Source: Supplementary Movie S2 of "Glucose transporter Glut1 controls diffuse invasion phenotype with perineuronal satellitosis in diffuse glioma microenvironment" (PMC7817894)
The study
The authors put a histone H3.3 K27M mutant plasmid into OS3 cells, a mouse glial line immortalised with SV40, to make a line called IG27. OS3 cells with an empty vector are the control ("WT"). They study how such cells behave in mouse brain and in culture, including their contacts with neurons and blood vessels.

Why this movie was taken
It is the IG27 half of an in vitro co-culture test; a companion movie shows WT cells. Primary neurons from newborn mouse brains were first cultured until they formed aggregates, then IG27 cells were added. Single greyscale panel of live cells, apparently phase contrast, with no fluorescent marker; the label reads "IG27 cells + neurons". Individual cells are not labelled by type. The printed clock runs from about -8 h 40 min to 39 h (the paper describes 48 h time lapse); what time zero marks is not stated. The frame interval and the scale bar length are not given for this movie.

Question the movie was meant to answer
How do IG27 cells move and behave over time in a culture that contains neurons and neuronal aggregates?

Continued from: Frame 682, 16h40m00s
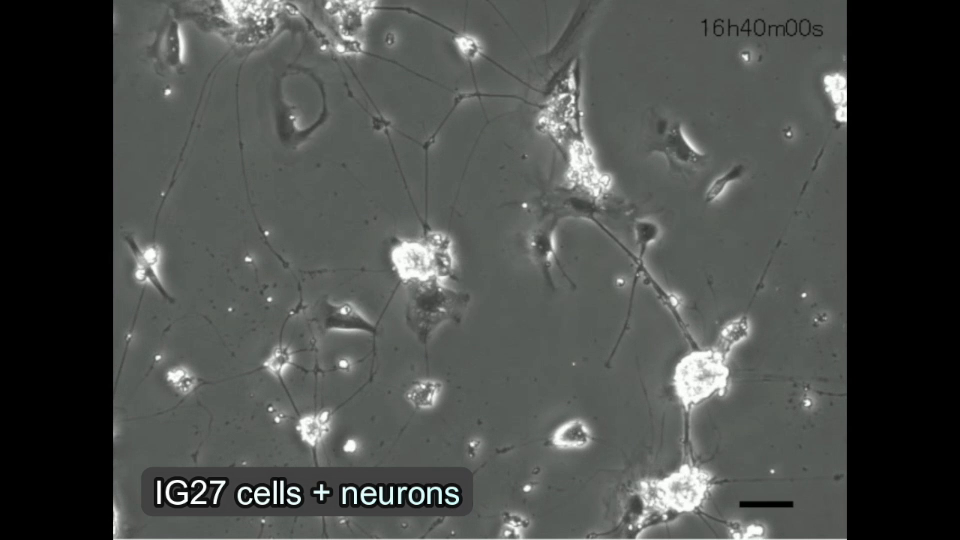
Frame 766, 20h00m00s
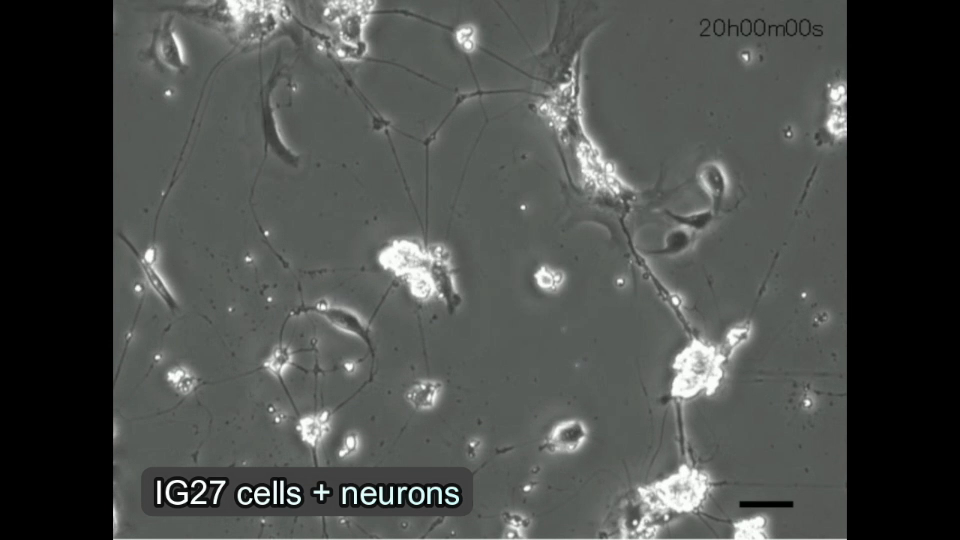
Motile glial-like cells are gathering beside the upper aggregate's cable, and their contact with each other seems to draw them together as much as contact with neurites does. The forked cell withdrew its long trailing process by about 18h20, which supports the view that its longest arm was not leading it, and it now stands off the cable on a short curved tail. The granular cell and a small neighbour had come together by 17h40, lined up end to end, then moved toward it, so by 20h the three sit close together. This could be adhesion or simply chance crowding.

The solitary cell's link to the flat cell was temporary: it backed off as a spindle, thinned to a tail by 19h20 and is now round, bright and lobed, fitting mitotic rounding or blebbing death.

The ring-shaped cell collapsed by 17h into a crescent, its recoiled rim folded against its body, and then came to lie along a fine neurite. At the central aggregate, the lower of the two flat bodies contracted into bright lobes by 19h20 but stayed on the cluster. The dark cell that left that aggregate now bows across a loop of neurites in the lower-left network, so it exchanged one neuronal contact for others.

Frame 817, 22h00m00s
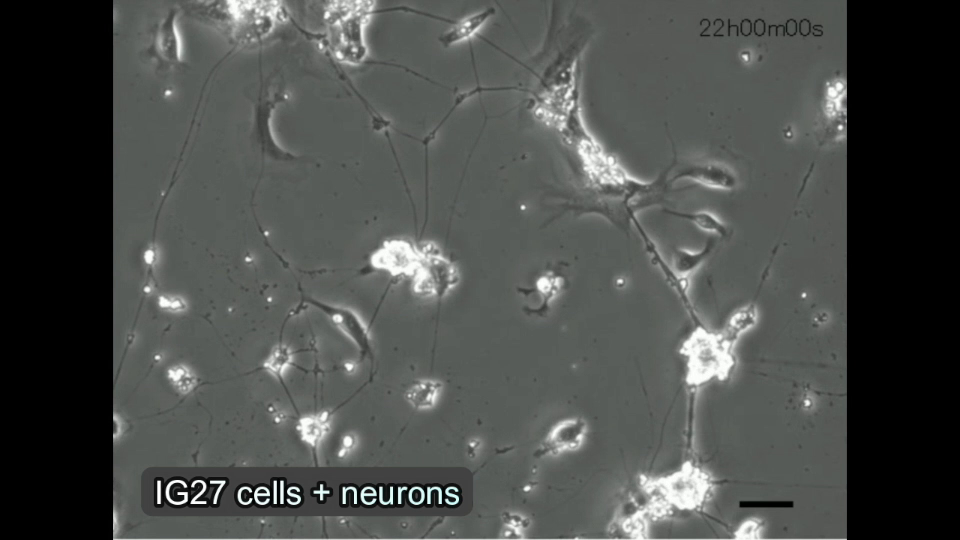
The group beside the upper aggregate is pulling apart sideways while each cell re-anchors toward the cable base, so neuronal or flat-cell contacts now outlast those within the group. The topmost cell released its neighbour by about 20h40, then elongated toward the flat cell at the aggregate's foot. The lowest pressed briefly against the middle cell and gripped the cable; by 22h it has shifted along the cable, one arm still reaching back to that neighbour. The gathering was therefore temporary, weakening my suggestion that these cells draw each other together.

Rounding again proves survivable. Probably the neurite rider, compact since 13h40, stretched into a spindle across its strands by 21h40, and the lobed cell on bare substrate put out dark, flattened lobes by 22h. That argues against blebbing death of the whole cell, but no division is clear. The far-left spindle instead collapsed between 21h and 21h40, leaving a small bright body, perhaps through detachment, rounding or death. Flat material on the central aggregate contracted into bright lobes again.

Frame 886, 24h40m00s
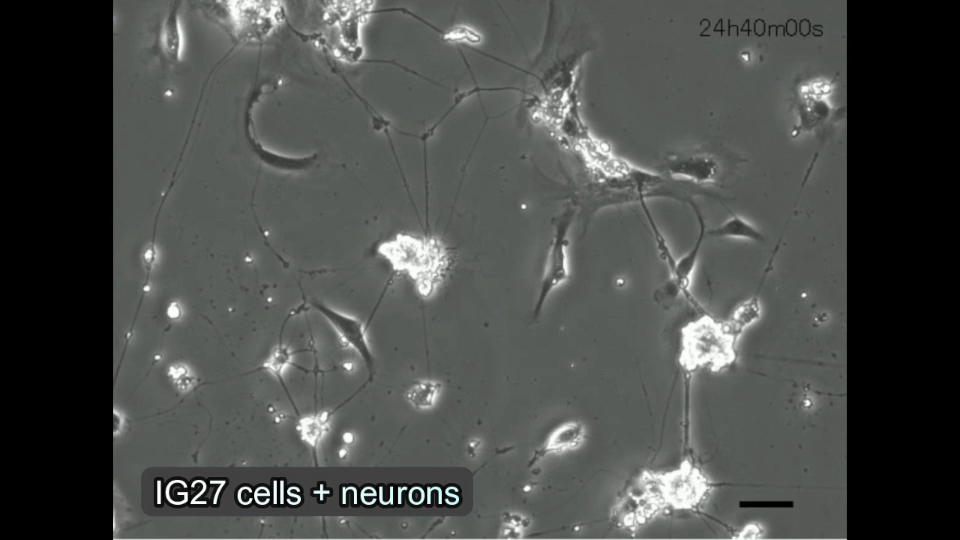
The cells are re-attaching and swapping partners, with the flat cell at the foot of the upper aggregate serving as a shared anchor. The lobed cell on bare substrate recovered fully: it spread arms in opposite directions by 22h40, sent a long process toward that flat cell by 23h and became a spindle touching its margin by about 23h40. That confirms its rounding was survivable, and no division is visible.

Beside the cable, the lowest cell gripped the bundle and spread a thin lamella across it from about 23h. Its arm stayed joined to the middle cell through 24h; by 24h40 the middle cell had let go, and a curved process now runs from the cable cell to the flat cell. This could be a transferred arm or one the flat cell supplied. The topmost cell withdrew at 22h40, then reached back.

The neurite rider's recovery was brief, since it rounded again by 22h20 and is only now flattening. Repeated rounding favours unstable adhesion over mitosis. The central aggregate's flat lobes also contracted again by 22h40.

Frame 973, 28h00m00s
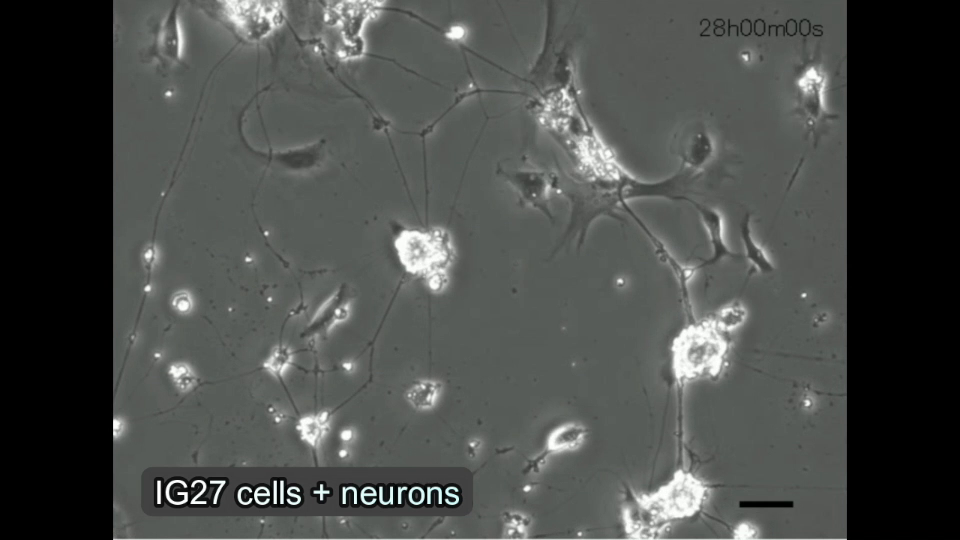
The flat cell at the upper aggregate's foot is still the anchor that wins, drawing attached cells away from the cable. The cable cell lost the lamella it had spread across the bundle by about 25h40, then moved its body up the curved process toward the flat cell. By 28h it stands off the cable on a thin foot, and the bundle kinks there, as if still under pull. The middle cell came back into contact with it between 25h and 26h20, then separated as a four-armed star by 27h20 and became a spindle, so cells touch repeatedly without staying joined. The spindle at the flat cell's margin held until 26h40, then its body moved quickly up beside that cell, probably by contraction toward an established adhesion.

In the lower-left network, the dark cell that once sat under the central aggregate rounded by 25h40 and respread by 27h20 as one spindle. The bright body still attached was already riding on it hours earlier, so it is unlikely to be a new daughter, and loss of adhesion fits better than division. The neurite rider's flattening did not last; it was round again by 25h and stays compact, fitting failing adhesion or declining health.

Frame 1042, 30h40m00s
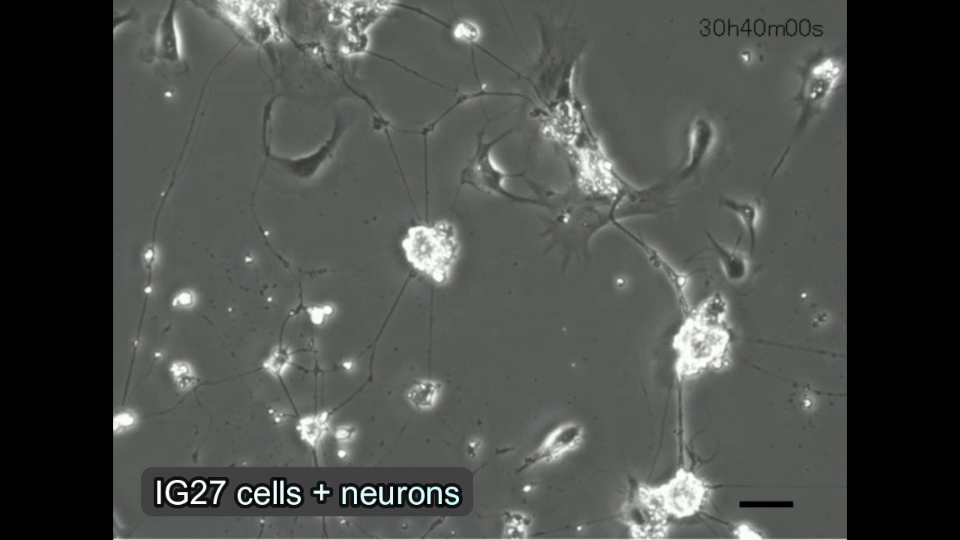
The flat cell's hold has failed on one side, so my "anchor that wins" was too strong. The cable cell lost its process to the flat cell at about 29h to 29h20, while the flat cell's own arm thinned and shortened, so either partner could have let go. It shifted toward the neighbouring spindle, met it end to end, and lost its last fine contacts with the cable after 30h. By 30h40 its body sits on the far side, tail trailing, fitting adhesion turnover followed by contraction.

Elsewhere, the flat cell keeps its partners: the cell on one flank stays tethered while elongating away, and that on the other curled up, then re-spread with arms toward the flat cell and nearby strands. Contact therefore constrains cells without immobilising them.

In the lower-left network, the same spindle rounded abruptly between 29h and 29h20, only about two hours after respreading, and is now brightly lobed; so short a gap argues for unstable adhesion or blebbing over another mitosis. The crescent-shaped cell below the upper-left aggregate crosses a neurite with its thin curved limb while its opposite tip swings up over bare substrate, so its curvature comes from its own contractile arc, not from following that neurite.

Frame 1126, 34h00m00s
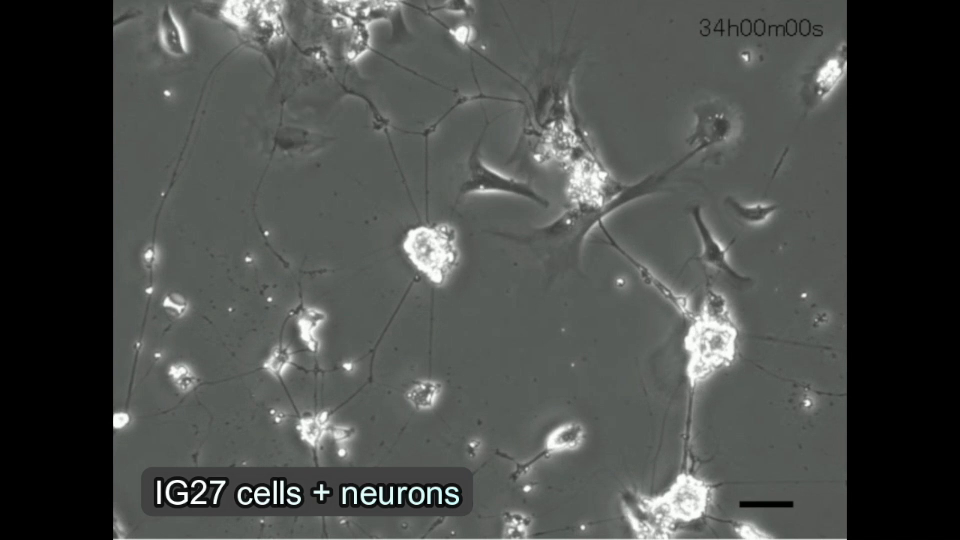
The flat cell at the upper aggregate's foot is becoming polarised along the one link it keeps. Its arm toward the tethered cell on the right thickened and lengthened, while the opposite edge drew out into thin extensions. Tension through the link may be aligning its actomyosin. The tethered cell broadened its front by 31h40, compacted around 32h20 to 33h20, then respread by 34h without letting go, so rounding need not break adhesion.

The partner on the left released its arm from the flat cell between 32h20 and 32h40, then shortened it, so "keeps its partners" held only briefly.

The pair beyond the cable separated by 31h20. The lower cell stretched, then by 33h20 sprouted arms beside fine neurites above the right aggregate, suggesting local re-engagement.

The crescent-shaped cell drew in its long limb beside the neurite by about 31h40 and flattened next to it by 32h20, as expected once tension between its two ends was lost. In the lower-left network, the lobed cell elongated along a strand by 33h20; no division is clear.

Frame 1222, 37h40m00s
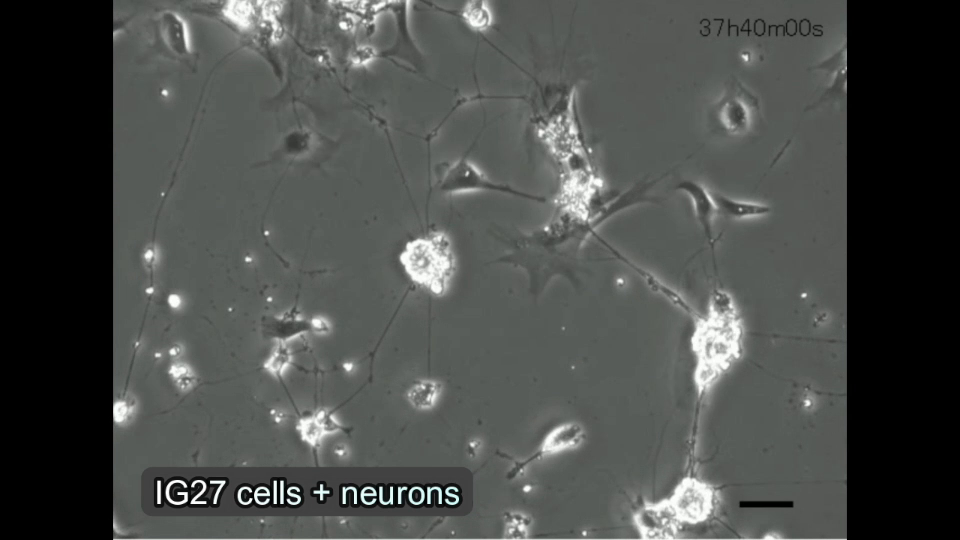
Cells are letting go of the upper aggregate's flat cell and moving by contracting toward one end. The tethered cell alternated between rounding and respreading (compact at 34h20, round at 35h40) while its link thinned. By 37h40 only a faint trace bridges the gap and its new lamella faces away. The flat cell's opposite edge has fanned into a many-pointed lamella, so its polarity no longer follows that link.

Above the right aggregate, the lower cell lengthened until about 35h40, then pulled its body away from the cluster. A fine line still joins it to the aggregate, either its tail or a neurite drawn taut. The side spur stayed nearly fixed as the body passed, so some "arms" I described were probably neurites. The neighbouring spindle stretched, then shortened, and the two touch again by 37h40.

The flat cell's former left partner slid toward a central-aggregate strand, trailing a long arm. In the lower-left network, the bright lobed cell flattened only after 37h, so it had stayed viable; division is unresolved.

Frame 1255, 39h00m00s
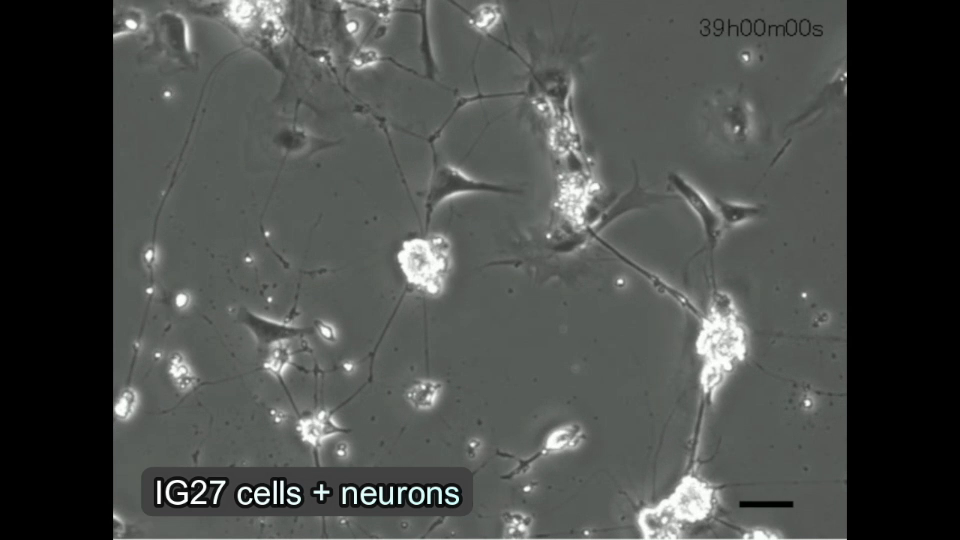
Motile cells are still exchanging anchors as the recording ends. The flat cell's former left partner gripped the strand by the central aggregate, planting a foot just above the cluster by about 38h20 to 38h40, then shortened the long arm that had reached the upper aggregate, again anchor first, retraction after. The flat cell itself retracted much of its many-pointed lamella, and its opposite arm shortened and turned upward. Its last link to the tethered cell is gone, and that cell has flattened into a thin, granular disc.

Beyond the cable, the paired cells stayed in contact, but the junction slid from their upper ends to mid-body as the lower cell straightened. In the lower-left network, the recovered cell spread into a broad triangle, leaving a small bright body at its side, with division still unproven.

Overall, these cells repeatedly visited and used neurons. The followed single cells all moved on, while flat cells at the central and upper aggregates stayed for many hours, so accumulation here is limited, not absent. In the companion WT movie the tracked cells travel much less, but one field of each cannot show that K27M is the cause.

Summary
Neurons had already sorted into compact aggregates linked by tensed neurite cables. Over nearly 48 h, glial-like cells crawled through this network by repeatedly anchoring, contracting and releasing, while the neurons formed a sticky, mobile scaffold. The forked cell gripped and left the right aggregate (-8h to -2h), then straddled and crossed its cable (-1h20 to 0h, again 5h to 7h20 and 11h to 16h40). Another rode a neurite toward the central aggregate, then reversed by 2h. A dark cell stayed beneath that aggregate until about 13h40, then moved into the lower-left network. A flat cell on the central aggregate rounded at 3h20 and respread at 5h40 as two bodies, most likely a division; other cells rounded and respread as one. One cell opened into a widening ring (8h40 to 16h), which collapsed to a crescent by 17h. Cells gathered beside the upper aggregate at 20h, dispersed by 22h, and later exchanged contacts with a flat cell at its foot (24h40 to 37h40). At 39h cells were still moving, one gripping a strand just above the central aggregate.

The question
The movie answers it partly. The cells move actively and change shape and direction often. They follow neurites (0h), touch or bridge to cables and aggregates (11h, 24h40, 39h), and linger there for minutes to many hours, but also cross bare substrate and leave. The authors' tracking movie counts the forked, solitary, neurite-riding, dark and ring-forming cells as IG27, so these are not merely carried-over glia in their reading. All five kept changing contacts. Flat cells did persist at the central and upper aggregates, and the probable division on the central one shows that cells could build up there by proliferation; the authors' fourth movie shows larger IG27 accumulation and division around an aggregate. Attraction is not shown: chance encounter plus adhesion would suffice. In the tracking movie, four IG27 tracks were about four times longer (median) than three WT tracks over the same number of frames, although WT frames are spaced more widely in time. With one field each, and denser neurites in the IG27 field, K27M is not isolated as the cause. Time zero is undefined, and cells merged with bright aggregates cannot be followed.

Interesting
First, the longest protrusion often lost: at 13h40 to 16h40 one cell moved away from its long arm, and several cells anchored before contracting. Adhesion strength may set direction. I am moderately sure of the pattern, less of the cause. Traction-force imaging with labelled paxillin, plus myosin inhibition, would test it.

Second, the right aggregate moved toward its lower neighbour until about 6h, closing the gap to about two fifths of its starting length, then moved back until the gap was about three quarters of it by 39h, while cables kinked beside attached cells. Motile cells may reshape neuronal networks mechanically. The movement is clear; their contribution is uncertain, since neurites generate tension themselves. Laser-cutting cables and omitting added cells would separate these sources.

Third, the upper aggregate thinned from a compact mass into a narrow column by 39h, while a flat cell spread at its foot, its lamellae showing from about 7h40 and its body from about 12h20. It may be a carried-over astrocyte or an IG27 cell, loosening or remodelling the cluster; neuronal loss is another explanation. The shape change is clear, its cause a guess. Labelled IG27 cells, GFAP and neuronal staining, and a death reporter would distinguish these.

